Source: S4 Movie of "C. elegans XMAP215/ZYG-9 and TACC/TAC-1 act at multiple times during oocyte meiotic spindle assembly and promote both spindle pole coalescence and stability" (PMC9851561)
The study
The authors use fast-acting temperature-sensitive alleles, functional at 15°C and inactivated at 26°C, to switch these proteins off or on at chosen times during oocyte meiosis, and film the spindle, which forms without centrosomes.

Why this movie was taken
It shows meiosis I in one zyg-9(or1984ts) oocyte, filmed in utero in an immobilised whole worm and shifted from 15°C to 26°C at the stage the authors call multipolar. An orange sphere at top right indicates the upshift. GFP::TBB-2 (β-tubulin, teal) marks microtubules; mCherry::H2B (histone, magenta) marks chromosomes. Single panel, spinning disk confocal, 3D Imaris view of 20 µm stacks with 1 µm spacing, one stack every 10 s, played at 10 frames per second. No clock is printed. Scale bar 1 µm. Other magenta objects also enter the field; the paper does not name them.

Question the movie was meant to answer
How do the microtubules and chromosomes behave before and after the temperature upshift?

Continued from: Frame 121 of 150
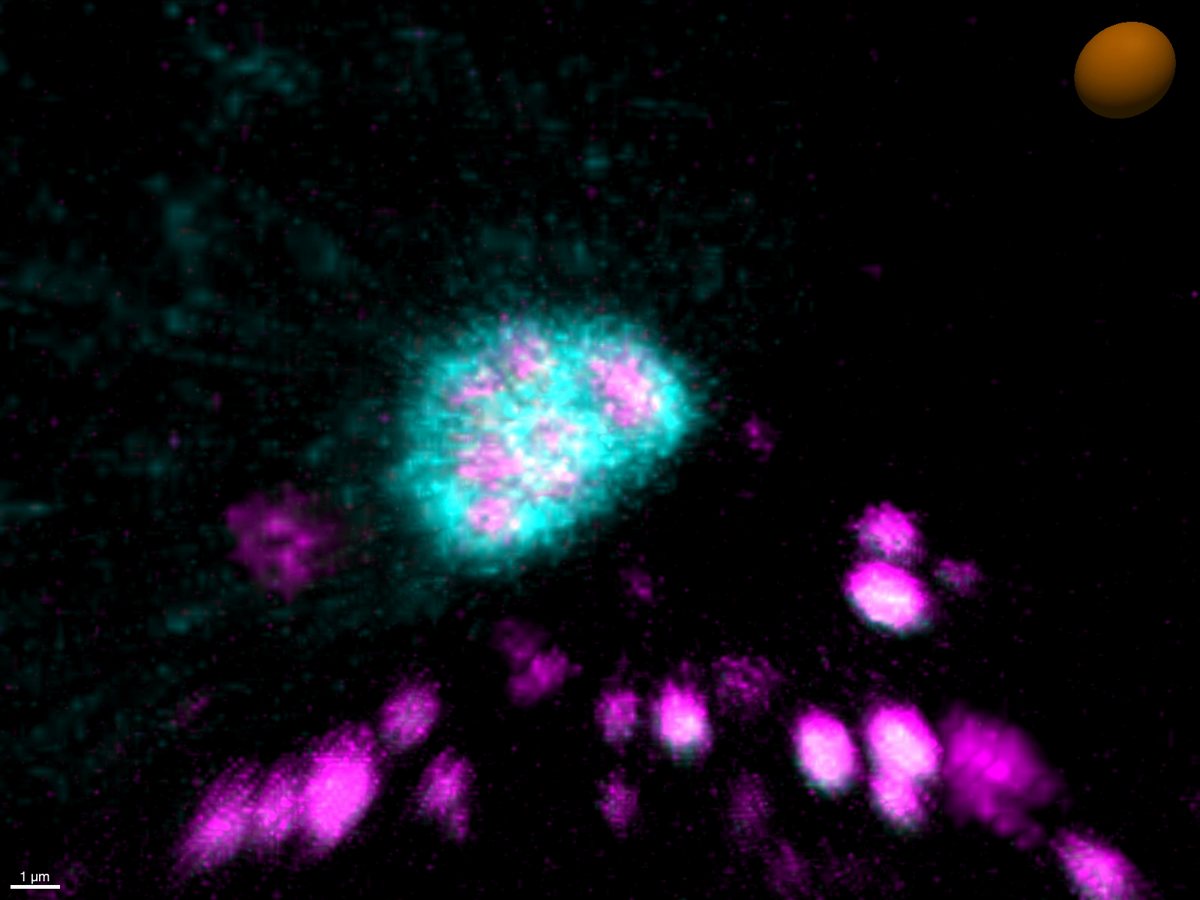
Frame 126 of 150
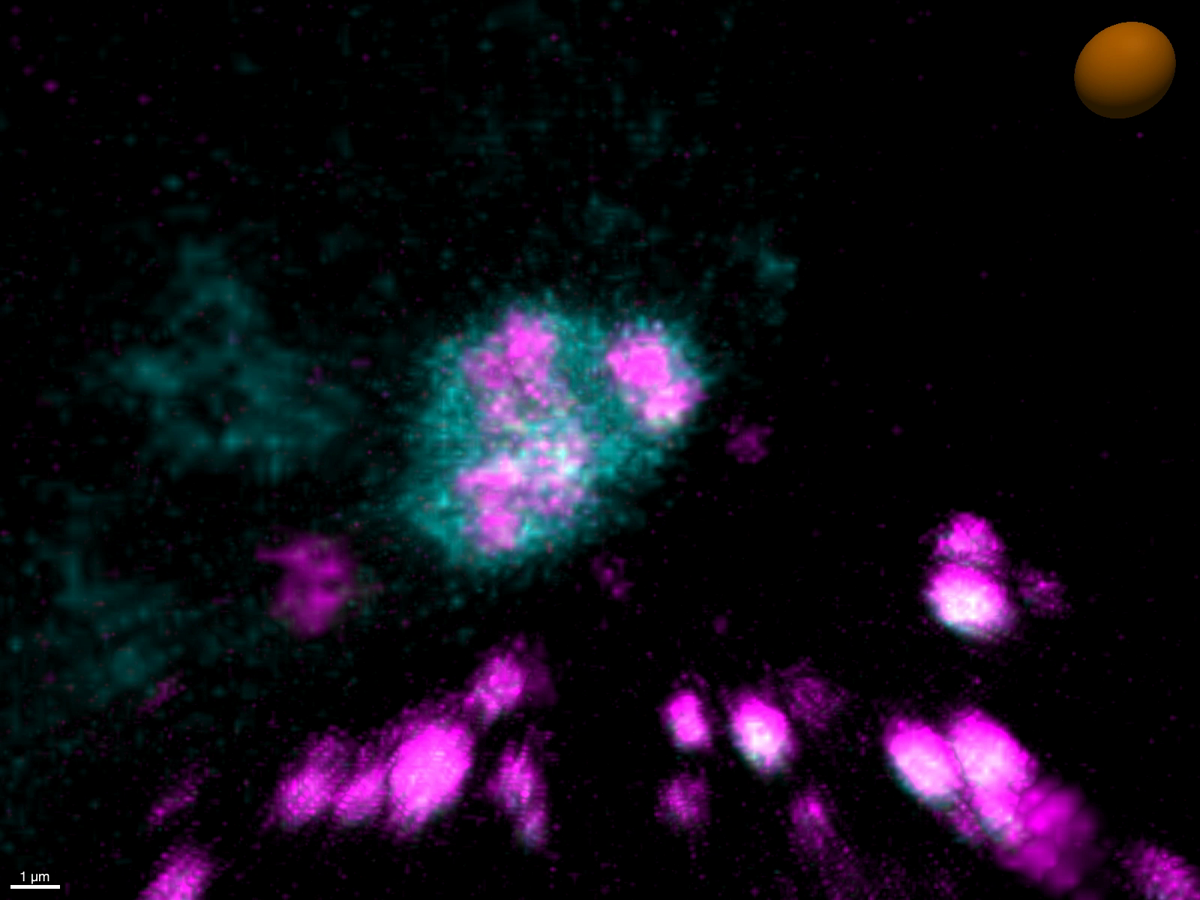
The oocyte is taking its spindle apart in place, and the bivalents are resolving into three groups rather than two. Over 50 seconds GFP::TBB-2 dims steadily through the whole mass while its span stays near 6.5 µm, so polymer is probably being lost without further contraction. H2B signal stays strong, which again argues against the spindle simply sinking deeper. This resembles the microtubule loss around normal anaphase, when severing by katanin and falling CDK1 activity are thought to thin the spindle.

The bivalent in the tapered end becomes clearly two-lobed and sits at the edge, where the taper blunts as microtubules thin around it. The others collect into two loose clusters. The gaps widen by only a few tenths of a micrometre, so thinning tubulin may be unmasking an existing arrangement, although early separation toward remnants of several poles is possible. About 14 minutes after upshift, no bipolar anaphase is visible. The sperm-like nuclei slide about 2 µm while the spindle barely moves.

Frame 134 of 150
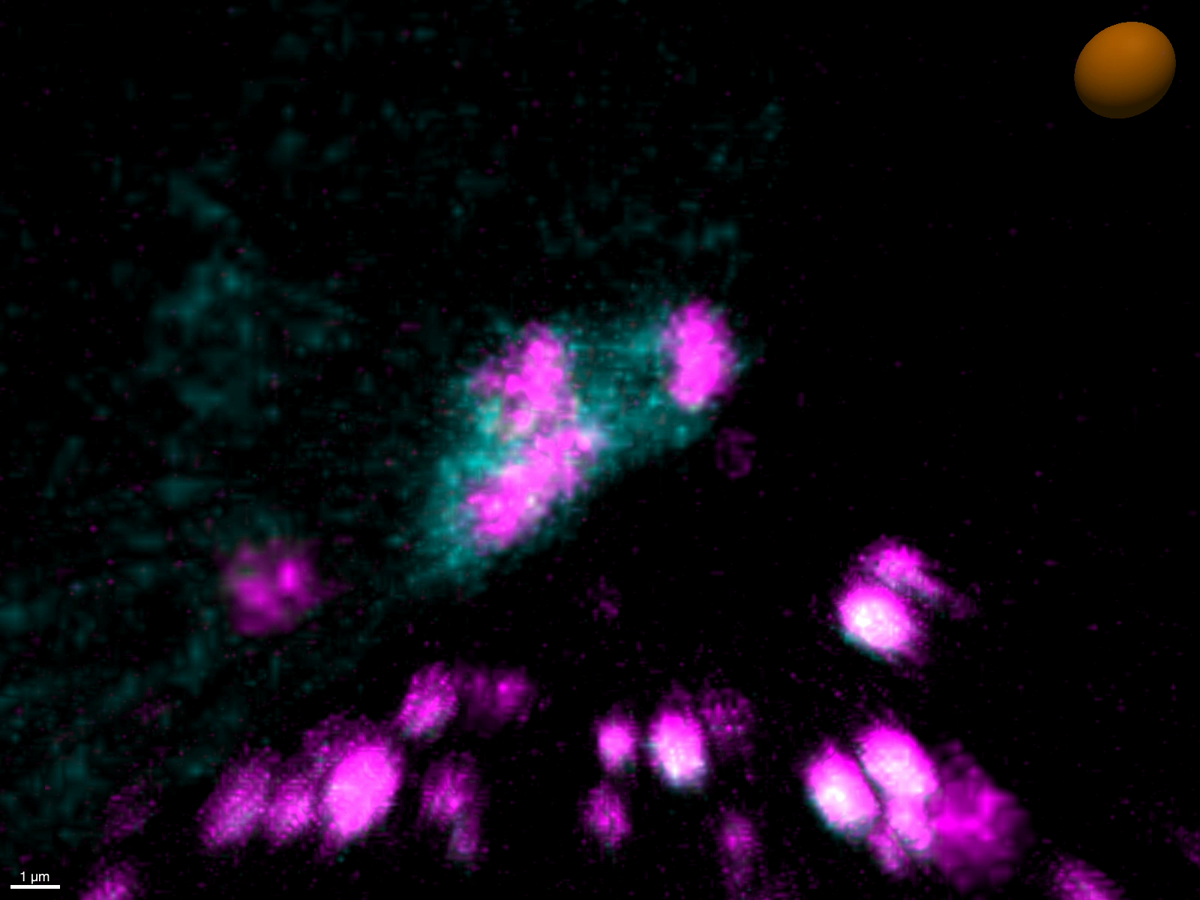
The oocyte now begins an anaphase-like separation, but its chromosomes part unequally. Over 80 seconds the H2B-marked body at the former tapered end moves about 1 µm farther from the other two clusters, which draw into contact as one larger mass. The earlier three groups thus become two, and the small widening in my last note was probably the start of this movement.

The microtubule array narrows from about 5 to 3 µm and lengthens by about 1 µm. GFP::TBB-2 persists between the separating masses and in a tail beyond the larger one. In normal *C. elegans* anaphase, microtubules between the chromosome sets help push them apart (PMC5684144); similar sliding may act here. Tilt could exaggerate the elongation or make the two clusters overlap.

The outlying body becomes a compact oval lying across the axis, with no partner of matching size. It holds about a quarter of the visible H2B signal, more than one of six bivalents would but well short of a full homolog set. It may be one or two bivalents displaced whole, or a partial set of homologs, so early disorder seems to carry into segregation about 15.5 minutes after upshift.

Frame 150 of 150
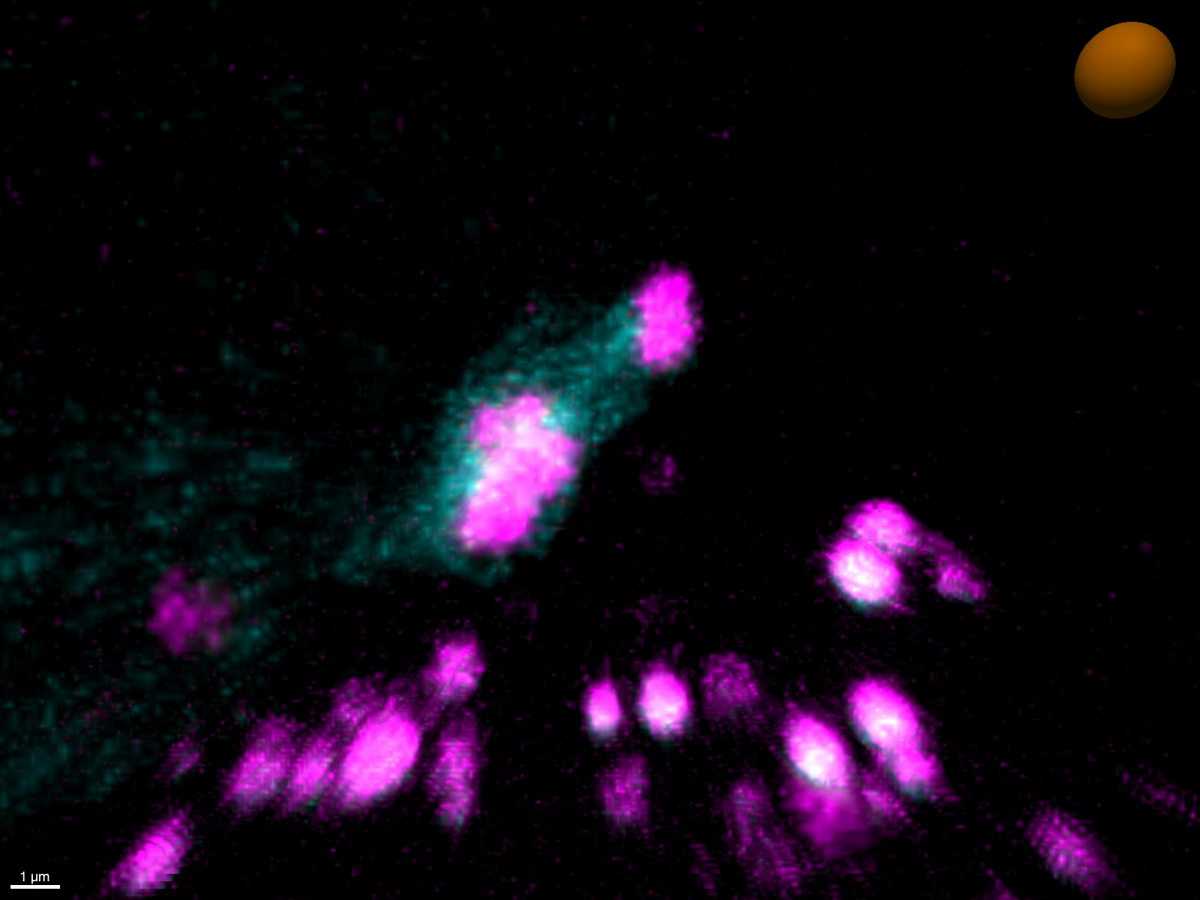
The oocyte carries its anaphase-like separation further, still along one axis and still unequally. Over about 2 min 40 s, the two clusters in the larger H2B-marked mass fold together and compact from roughly 4.5 to 3.5 µm long, while the centre of the outlying body moves only about 0.5 µm farther away. The gap between their facing edges barely widens, so compaction accounts for much of the change.

GFP::TBB-2 now forms a narrow column with lengthwise streaks between the masses, ending at the outlying body, while the tail beyond the larger mass weakens. Sliding between the masses probably drives the slow separation as outer microtubules disassemble, though tilt could alter these distances.

The larger mass covers nearly three times the area of the outlier, although an edge-on chromosome set could exaggerate this. About 18 minutes after upshift, the oocyte can impose a late two-way split, but the movie ends without showing equal homolog sets. The study's control oocyte given the same upshift parts its chromosomes into two sets of similar size, so heat alone is unlikely to explain the inequality; one oocyte of each kind still cannot show how often it happens.

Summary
The oocyte builds its spindle without centrosomes: microtubules assemble, bundle into small poles, and those poles normally merge into two. At 15°C the condensed bivalents began scattered in diffuse tubulin (0 min). A microtubule shell about 10 µm across formed around them by 3 min and became an angular, multipolar array by 6 min. The array had begun to compact when the upshift came, at about 6.8 min, and kept compacting for under a minute more. It then split, resolving into three poles by about 10 min with the six bivalents divided among them. Poles appeared, focused, partly merged and persisted until about 16.5 min, without a shared chromosome plate. The array then collapsed into a rounded mass, about 7.5 µm long by 19 min, and lost tubulin signal. From about 21 to 22 min the chromosomes parted along one axis, and by 25 min a small and a much larger mass were joined by a narrow microtubule column. Motors and crosslinkers probably drove the focusing and collapse, while cell-cycle progression continued despite the disorder.

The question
The movie answers this well for one oocyte. Before the upshift, microtubules form a peripheral cage that becomes multipolar while bivalents stay unaligned inside (frames 1, 20, 39). Afterwards, microtubules remain abundant and focus into poles, but these are not reduced to a stable pair (frames 63, 82, 100). Bivalents remain spread among them, the array collapses without clear bipolarity (frames 108–118), and chromosomes separate late and unequally (frames 134, 150). This movie has no control of its own, but the paper's control oocyte upshifted at the same stage (S3 Movie) shows two poles within about 3 min and two similar chromosome sets parting by about 11 min after the shift, against about 14 min here. A second allele, *zyg-9(or634ts)* (S5 Movie), also passes through several poles and a rounded mass before splitting unequally, and ZYG-9 knockdown likewise destabilises poles (PMC7328010). Impaired pole coalescence after ZYG-9 loss is therefore well supported. Single oocytes do not show how often it happens, and depth, tissue movement and overlap limit late chromosome counts.

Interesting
1. The oocyte imposes a single separation axis on a mass that never became clearly bipolar (frames 118–150). The small outlying mass leaves from the end where the side pole was absorbed, and the split runs within about 20° of the collapsed array's long axis. The axis may therefore be inherited from a remnant of that pole, or be made anew by anaphase microtubules between the chromosomes. The split is clear, but its mechanism is uncertain. Following ASPM-1 and individual chromosomes through the collapse, and removing the central-spindle protein CLS-2 acutely after it, would separate these.

2. Some poles merge and sharpen while others stay apart (frames 82–100). ZYG-9 may matter more for coordinating distant poles and keeping merged ones together than for local focusing, or residual activity may remain. Confidence is moderate, because rotation can mimic merging; pole foci that fuse and then break apart have been seen after ZYG-9 knockdown (PMC7328010). Tracking the pole protein ASPM-1 in 3D, in mutant and control oocytes under the same upshift, would test this.

3. Faint tubulin streaks lie in the region beside the spindle at the end (frame 150), on the side away from the sperm-like nuclei. They could be microtubules growing near the oocyte cortex, where ZYG-9 knockdown is known to raise microtubule levels (PMC7328010), or belong to neighbouring tissue. Confidence is low. A membrane marker and EBP-2 comet imaging, with controls, would locate them and show whether they are growing.

